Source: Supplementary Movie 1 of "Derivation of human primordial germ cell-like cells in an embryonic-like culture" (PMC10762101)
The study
The authors grow human pluripotent stem cells, plated as single cells, in a culture with a gel overlay of extracellular matrix (Geltrex). They vary gel bed thickness, cell seeding density, overlay concentration and the time the overlay is added, and test how these affect the structures and cell types that form, as a model of the human embryo around implantation.

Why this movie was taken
It belongs to the first screen of culture settings. The text cites it alongside cultures given 4% Geltrex overlay on day 1, but the exact settings, cell line and treatment of this field are not stated. Single panel, greyscale transmitted light, apparently no fluorescent marker, so cell identity is not reported by any colour. The printed clock gives culture time (t), from 12 h to 83 h in the usable frames; the frame interval is not stated for this movie. Scale bar 50 µm.

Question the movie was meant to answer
How do the cells and the groups they form change in shape, size and arrangement over time in this culture?

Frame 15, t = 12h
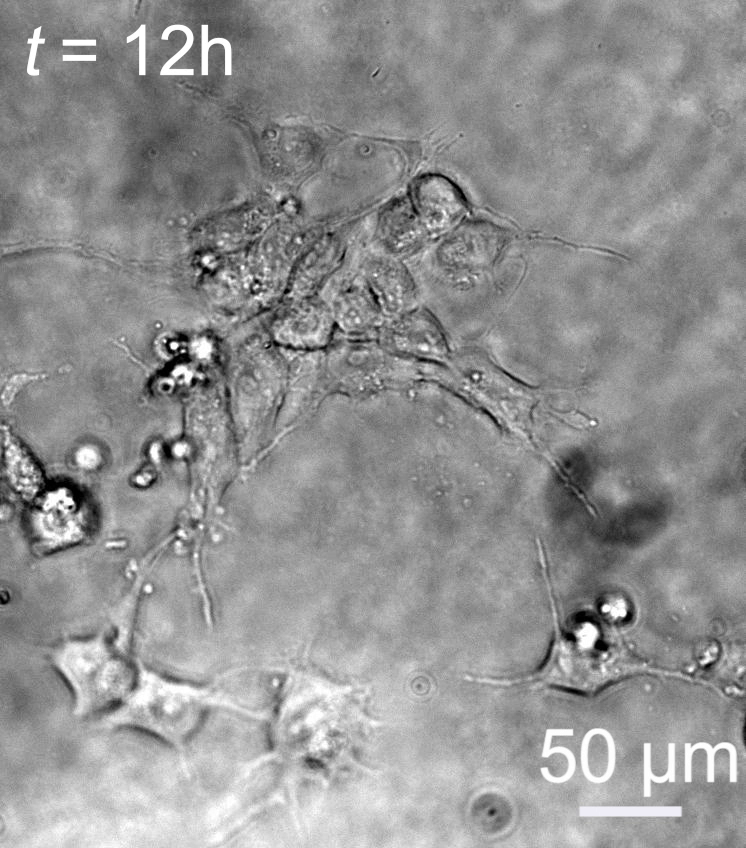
Human pluripotent stem cells are epithelial: they bind one another through E-cadherin, grip matrix through integrins and pull with actomyosin. In other work, matrix around a small group prompts the cells to polarise, with apical faces turned inward around a lumen, as the epiblast does near implantation. The experiment asks how gel bed, density and overlay steer single cells toward such structures, and which cell types arise; without a marker, this movie can report only shape and arrangement.

At 12 h the cells have attached and are assembling, but not yet as a closed epithelium. Roughly fifteen cells form a loose, irregular group, some pressed together and others flattened at its edge, with no evident lumen. Marginal cells send thin processes 50 µm or more across the gel, probably probing for matrix and neighbours, and a chain of cells below already reaches toward the group. The concave, smooth edges strung between anchoring points suggest cells under tension. Such long processes would also fit low myosin activity from a ROCK inhibitor, often used to keep dissociated cells alive, though its use here is not stated. Small refractile bodies are probably cells or fragments that died after plating. If overlay came on day 1, it may not yet be present.

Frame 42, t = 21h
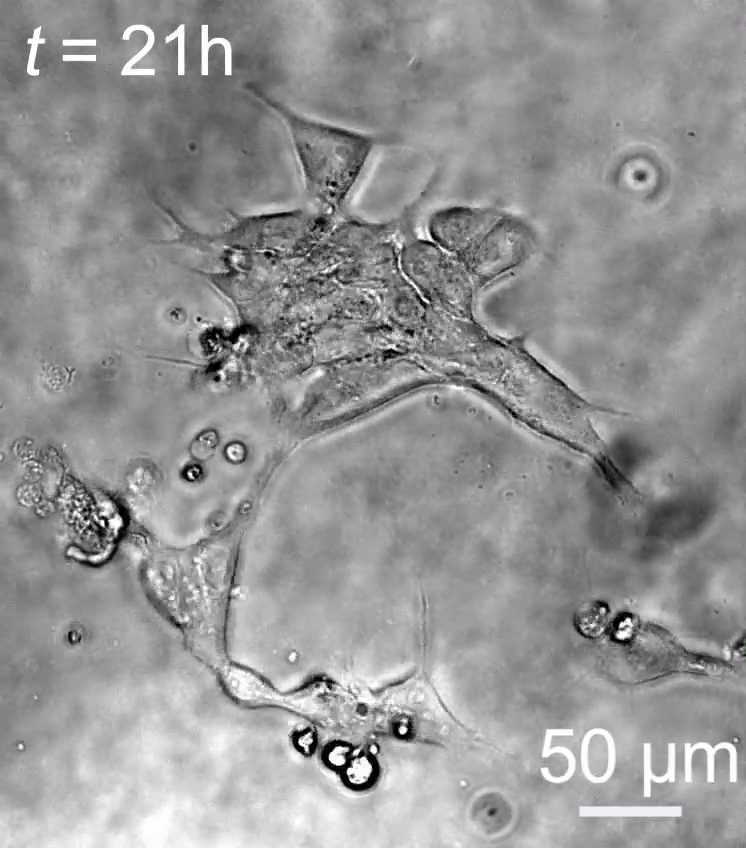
The cells are now pulling themselves into one cohesive, tensile sheet. Between 12 and 21 h the main group closes its internal gaps, its cell outlines become hard to distinguish, and most of the long marginal processes shorten or disappear. Its lower border becomes a smooth, continuous arc, as expected if E-cadherin contacts mature and actomyosin tension is shared along the edge. Fading ROCK inhibition could contribute, but neither its use nor its removal is stated. There is still no evident lumen.

The lower chain grows by division while it joins the group. Its spiky end cell becomes two rounded daughters by 15 h. The cell at the other end rounds at 17 h, losing its link to the group, and two cells occupy its place by 18 h. A new link forms by 19 h and is a taut strand at 21 h. The middle cell then rounds at 20 h, parting from the end pair, and appears as two cells within the hour that rejoin the pair by 21 h. Mitotic rounding therefore seems to break links only temporarily. The end pair darkens and sheds refractile bodies from 20 h, so part of it probably dies.

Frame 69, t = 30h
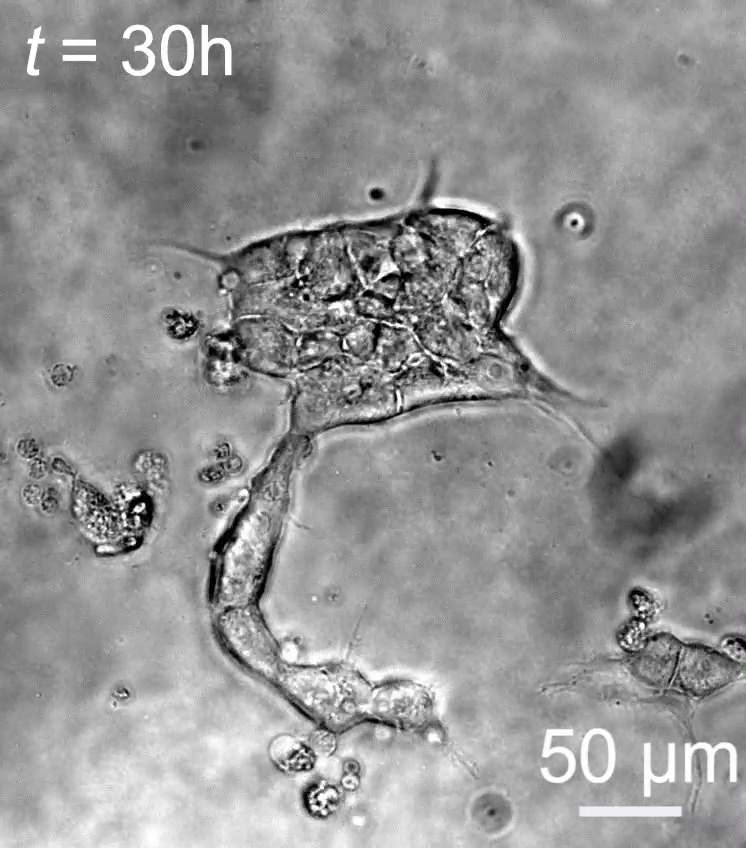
The group is now compacting from a spread sheet into a thicker, tighter epithelial island. The fastest step falls between 22 and 24 h, when the outlying upper cell rounds and the long lower arm is pulled in. The upper cell has merged with the group by 25 h. By 30 h the outline is smooth, with few processes, and individual cells are sharply outlined, probably because they have grown taller against firmer junctions. Rising myosin contractility would explain this; a medium change or overlay addition near day 1 could contribute, but neither is documented here. Small bright gaps between cells are not convincing lumens.

The lower chain tightens too, releasing its side attachment by 24 h and becoming a thicker cord of cells in series. Its two end cells, already separated by a border at 25 h, round up to a narrow neck at 28 h and then broaden their contact, so this is probably contraction rather than division. The isolated neighbouring cell does divide: it is round at 25 h and a pair by 27 h, still joined.

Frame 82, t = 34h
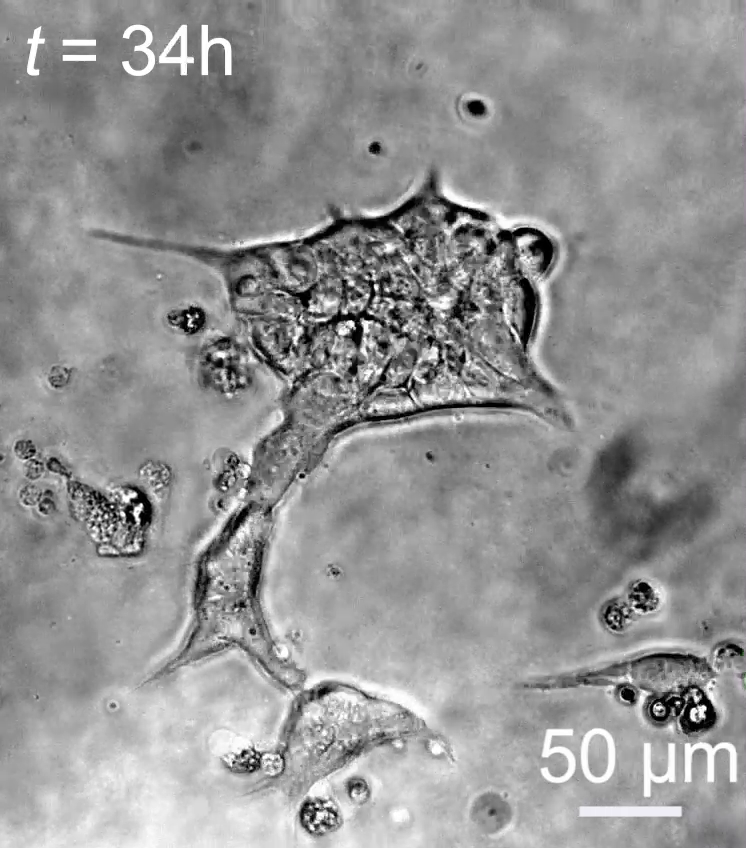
The cell chain is under enough tension to break, yet its cells can reconnect. Its uppermost link parts by 31 h, and both free ends recoil into smooth, rounded tips, suggesting that a cell-cell contact gave way under contractile load. The tips nearly touch at 32 h and rejoin by 33 h, probably through renewed protrusion and cadherin contact. The group's side of the link then flattens into a broad arm, while the lower cells spread sideways processes, perhaps gaining new matrix anchors.

The main group stops simply compacting: its upper edge becomes concave between pointed attachments, and its left process lengthens, so traction on matrix now opposes contraction. A rounded cell or large bleb bulges from its upper right edge by 33 h; mitosis or extrusion could explain it. There is still no clear lumen.

In the isolated pair, one daughter probably dies between 32 and 33 h, leaving an elongated survivor beside a fresh cluster of refractile bodies.

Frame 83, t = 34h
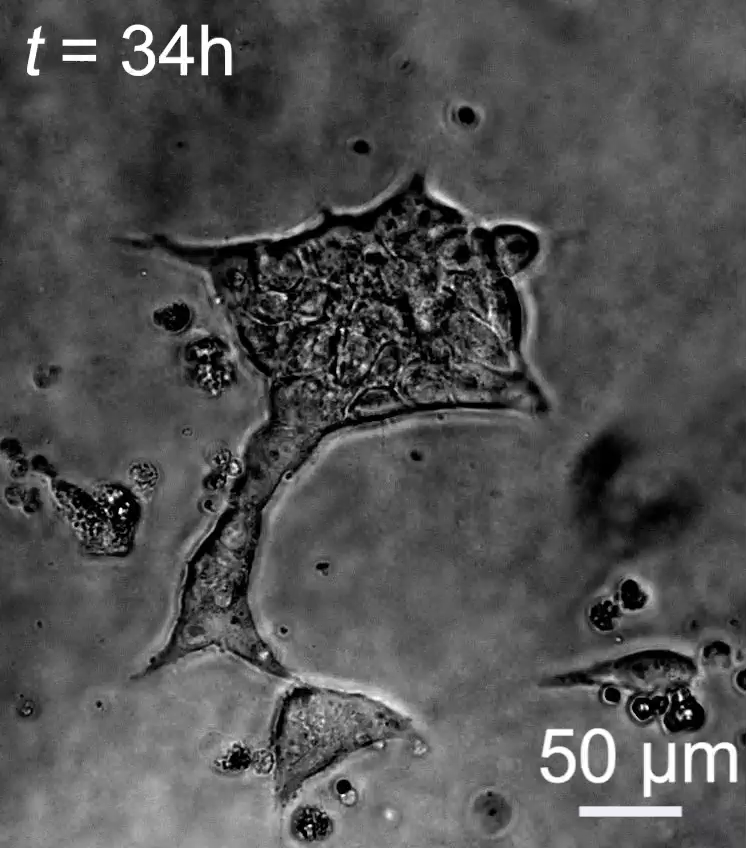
The cells keep their tissue architecture while some anchors draw in. Relative to nearby debris, the main group's long left process is roughly 15-20 µm shorter, and the small group of cells at the low end of the chain has pulled in its side extensions to become a compact triangle. More contraction or weaker matrix grip would explain this. The isolated survivor's leading process also looks shorter, but the field is only about half as bright and is displaced by several micrometres, so a thin tip could simply be lost. A shared cue acting on all the cells is therefore not shown. The clock still reads 34 h, so recording may have been interrupted by handling such as a medium change or overlay addition, though neither is documented.

The chain's repaired upper link holds and looks broader, which supports renewed adhesion. The bulge on the group's edge is less spherical and broader-based, favouring a cell settling back over extrusion, with no division visible. The group still shows no clear lumen; its altered internal outlines may simply reflect focus.

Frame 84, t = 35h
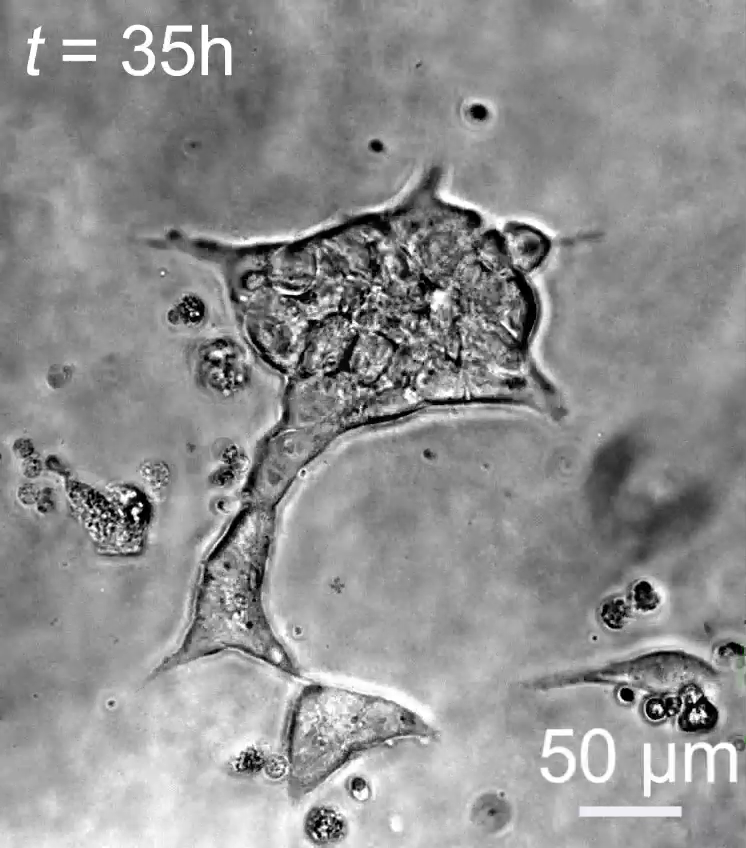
The group is rounding up internally while staying anchored at its corners. Its cells bulge as rounded domes with dark clefts between them, where an hour ago outlines were flatter and more interlocked. The right margin swells outward, leaving its lower corner as a narrower, still-attached spike, and the upper edge pulls straighter. Higher cortical tension, making cells taller, would explain this, as would partly loosened junctions. A change in focus and contrast across the field could exaggerate the clefts, so they are not evidence of a lumen.

With brightness restored, the isolated survivor's leading process again shows most of its earlier length, so it either regrew within minutes or had only been hidden in the dim view. The group's left process does not return, so that withdrawal was real, and the small group at the chain's low end stays a compact triangle. The bulging edge cell now shows a clear thin process reaching outward, further favouring a living, attached cell over extrusion. The repaired chain still holds.

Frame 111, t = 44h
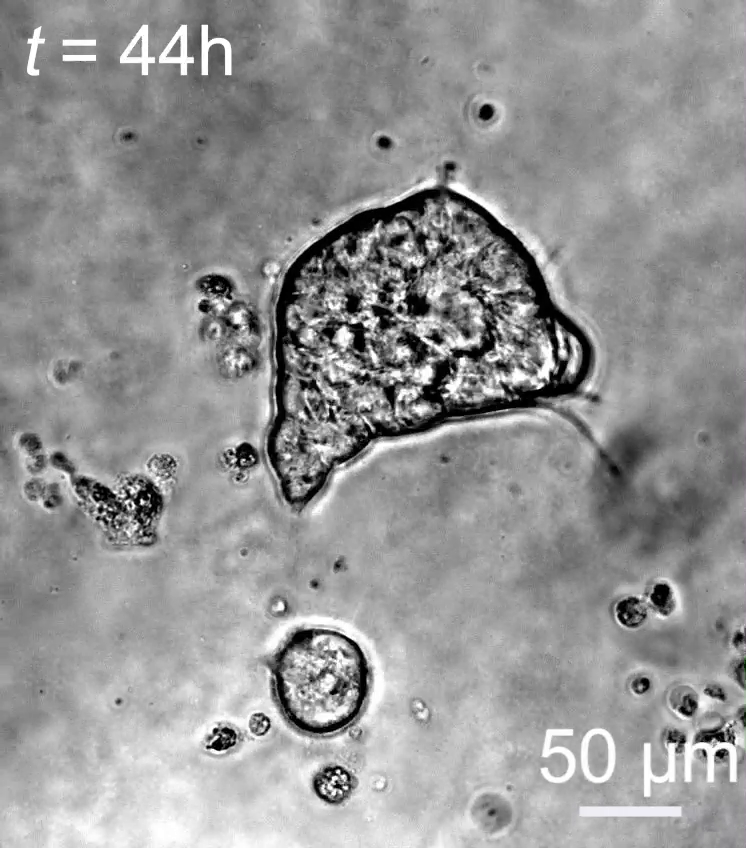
The tissue is now winning its tug-of-war with the matrix and rounding into a thick, smooth-edged mass. Its left anchor goes first, by 38 h, and the chain's side anchor by 39 h. The chain's upper cells are then drawn into the group as the link below them thins to a thread, which has parted by 44 h. High actomyosin tension with weakening matrix grip would explain this, and softer gel or added overlay could contribute. A fine process at the lower right shows that probing continues.

The few cells at the chain's low end round up from 36 h and, once the thread parts, form a separate ball about 45 µm wide, too large for one rounded stem cell. The bulging edge cell merges into the group by about 38 h, ruling out extrusion.

Inside, cells look elongated and radially arranged from 41 h, and a rounded, dark-edged profile persists from 39 h. This suggests polarisation around a nascent lumen, but a rounded or dying cell in thick tissue could look similar.

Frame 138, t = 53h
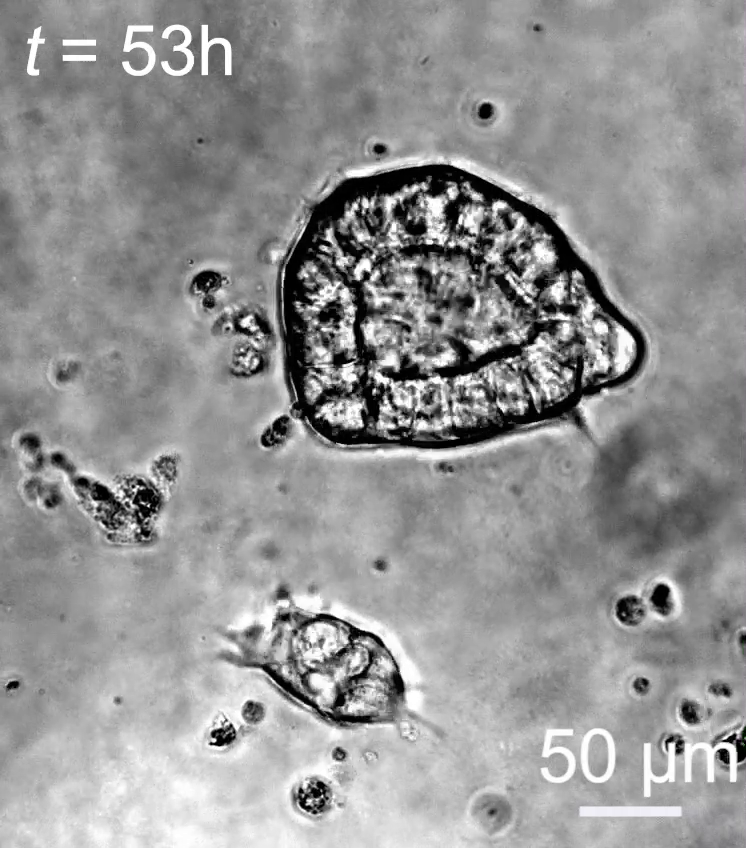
The main group has organised into a polarised epithelial cyst. A partial inner border at 45 h, beside the dark-edged profile seen earlier, becomes a nearly continuous boundary about 95 µm wide by 53 h, ringed by tall, radially aligned cells roughly 35 µm high. This strongly favours a lumen over my dying-cell alternative. In other pluripotent cysts, matrix-facing integrins orient apical membrane delivery inward and ion pumping draws in fluid, which probably enlarges this cavity too; no wave of death is visible to hollow it. The grainy interior may be cells above or below focus, so an empty cavity is not proven. The wall shows no thin, amnion-like side.

The lower-left anchor retracts by 48 h. At the right edge, one rounded body at 46 h is two at 47 h and then a broad refractile lobe still attached at 53 h; division is possible, but whether its cells stay is unsettled.

The small cluster starts its own probable lumen almost as early. From 45-46 h its cells surround a dark-edged bright centre, about 20 µm across at 47 h and 25 µm at 50 h. A related culture also has lumenal cysts by day 2 (PMC5547056). The cluster meanwhile puts out processes at both ends and stretches between them; by 53 h rounded cells crowd the centre, so the lumen is not yet stable.

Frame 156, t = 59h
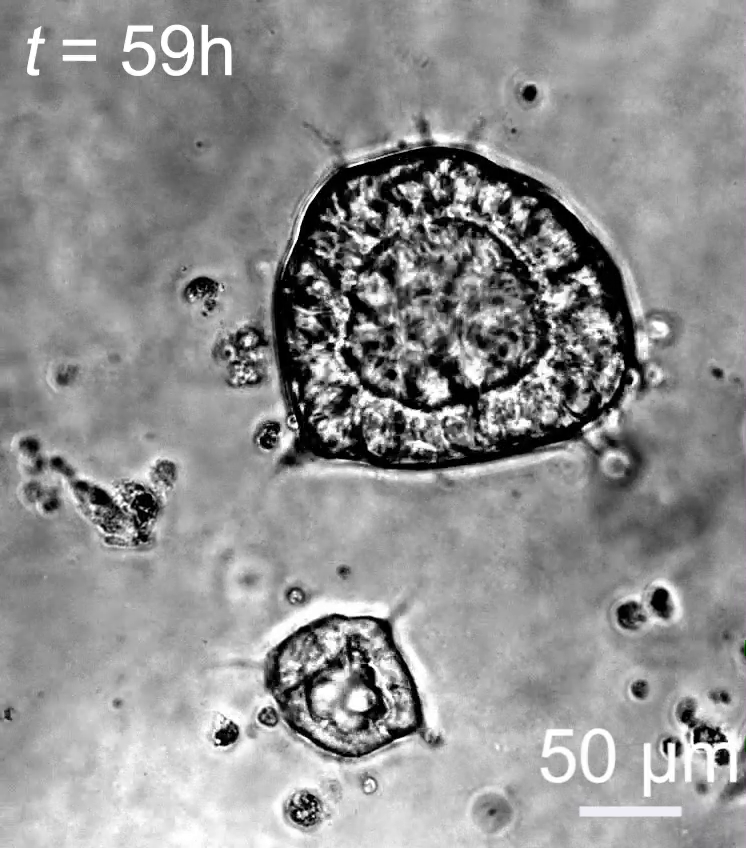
The main cyst is inflating and growing together, so its cavity rounds out without thinning the wall. The inner boundary deepens from about 65 to 90 µm but hardly widens, and loses the corner that pointed into the right-hand tip. The wall stays roughly 30-40 µm thick, so cells are probably being added as luminal pressure and apical tension smooth the cavity; a single optical section cannot prove a rise in volume.

The refractile tip narrows after 53 h and collapses around 55 h into small bodies outside a smooth edge. At least some of that lobe was therefore shed, by blebbing, death or tearing, while the rest was probably pulled in. New fine processes on the upper surface and a renewed lower-left spike show that the basal side still grips matrix.

The small cluster clears and enlarges its probable lumen as it stops stretching. It draws in its left processes, and by 55 h its cells form a ring around a smooth, dark-edged bright centre about 35 µm wide. The space becomes lobed by 59 h, probably as wall cells bulge into it, but it stays open. Its right edge meanwhile straightens between two corner anchors.

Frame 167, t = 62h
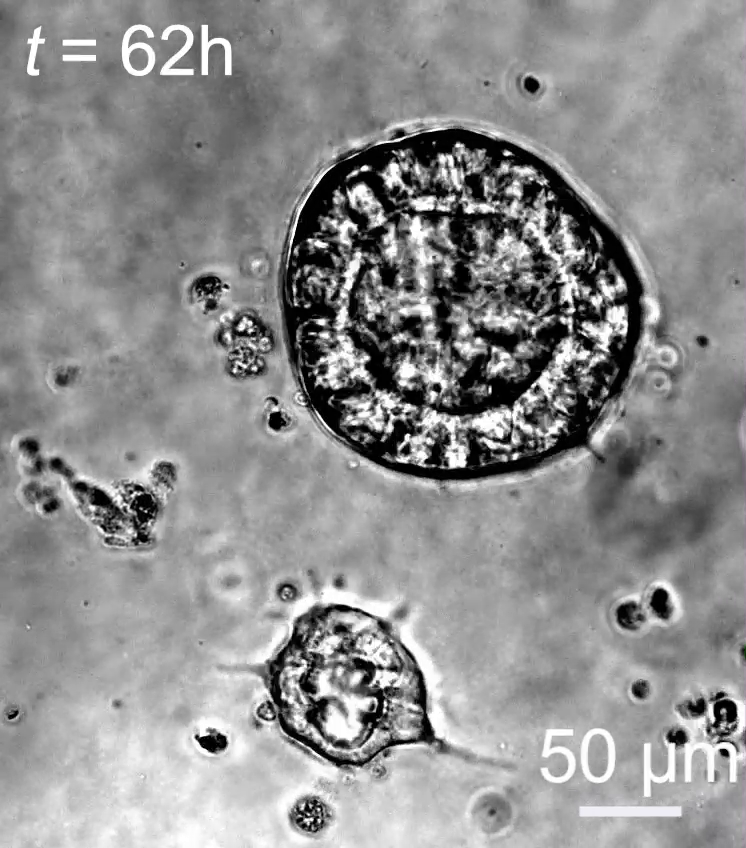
The main cyst is giving up its last strong corners and becoming nearly spherical, as expected when luminal pressure and shared cortical tension outweigh local pulling on matrix. Its lower-left spike is gone by 60 h and its upper processes shorten, leaving a smooth outline, while its height rises from about 160 to 172 µm at almost unchanged width. The cavity stays near its earlier size until about 61 h, then widens to roughly 109 by 100 µm by 62 h. The radially aligned wall remains 30-40 µm thick, so fluid entry with added cells or cell growth is likelier than stretching, though a focus shift could contribute. A short process emerging at the lower right by 62 h shows that matrix probing has not ended.

The small cluster instead keeps pulling outward: its lower-right process lengthens to about 45 µm. Its probable lumen persists but is deeply lobed, roughly 35-40 µm across, as rounded wall cells push into it; several small cavities side by side could look similar. A rounded cell or bleb bulges from its upper-left edge at 61 h and is resorbed by 62 h; mitotic rounding is possible, but no daughters are visible.

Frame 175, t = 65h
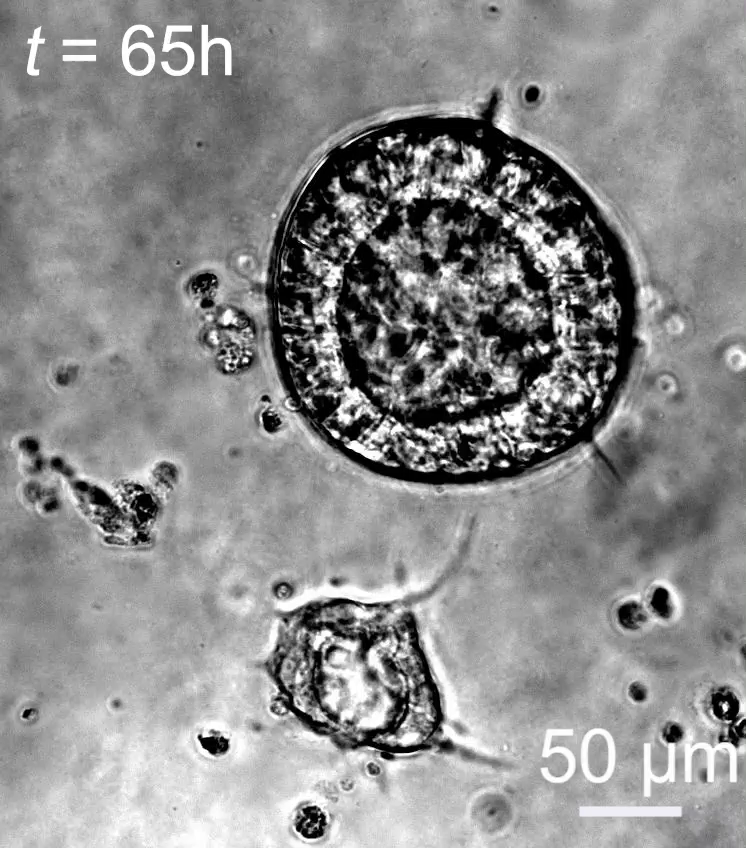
The main cyst is enlarging modestly and pushing into its surroundings, while its basal cells begin probing matrix again. It grows from about 175 by 171 to 180 by 179 µm, and dead-cell debris beside its left flank shifts several micrometres away while more distant debris stays put, favouring real expansion over a focus effect. The cavity changes shape without a clear net gain in area. Added cells or cell growth could therefore explain this step better than fluid pressure alone. A rounded inward bulge of the wall at 64 h is gone by 65 h; apical mitotic rounding is possible, but no division is resolved. A new upper process appears at 64 h, and the lower-right one reaches about 25 µm.

The small cluster swaps anchors: its left process is lost, and by 65 h an upper-right process about 50 µm long reaches toward the cyst, by guidance or chance. Its right edge straightens between the two anchors, suggesting tension. Its probable lumen keeps enlarging, to about 45 by 55 µm, with a sharper border. Rounded profiles still divide it, either wall cells bulging inward or small cavities not yet joined.

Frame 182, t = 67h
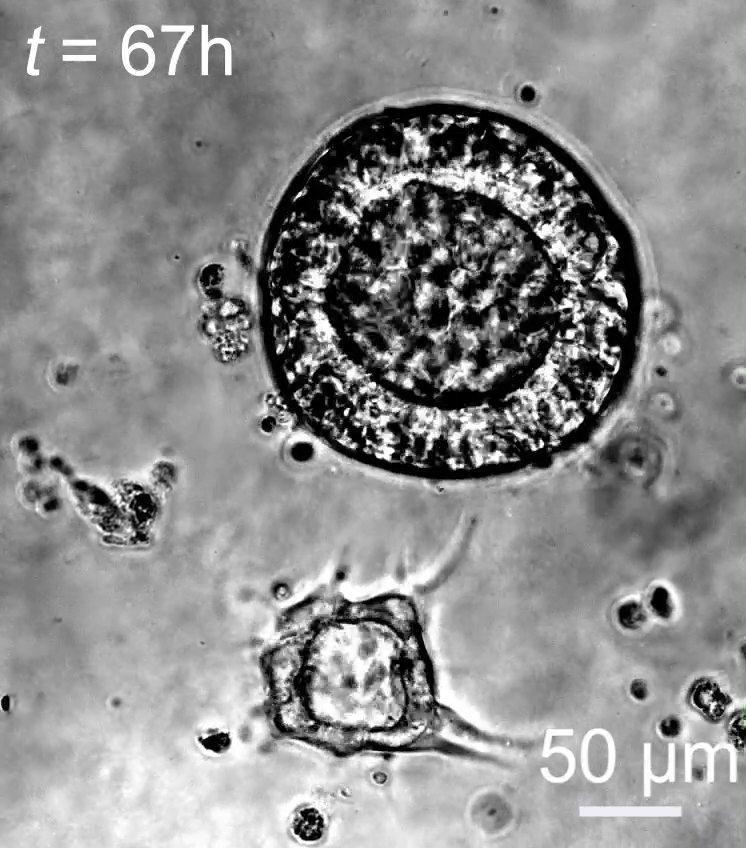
The small cluster's probable lumen becomes a single smooth space. Around 66 h the rounded profiles dividing its bright centre disappear, leaving a smooth-bordered cavity about 50 µm across inside a continuous cell layer. Small cavities may have merged and filled with fluid, though inner cells could also have moved into the wall or out of focus. Its wall is only about 15-20 µm thick and still scalloped, roughly half that of the main cyst. A forked process at its lower right shows traction on matrix continuing as the lumen enlarges.

The main cyst keeps growing, to roughly 187 by 183 µm, and its cavity widens from about 106 to 117 µm while its wall stays thick, consistent with fluid entry plus added cell material. Its upper and lower-right processes are lost by 67 h, and a fine upper-left one lasts under an hour, so basal probing is transient. A refractile bulge appears at the lower-right edge by 66 h, and separate rounded bodies lie outside both lower flanks by 67 h; blebbing or basal shedding of dying cells could explain them, though drifting debris remains possible.

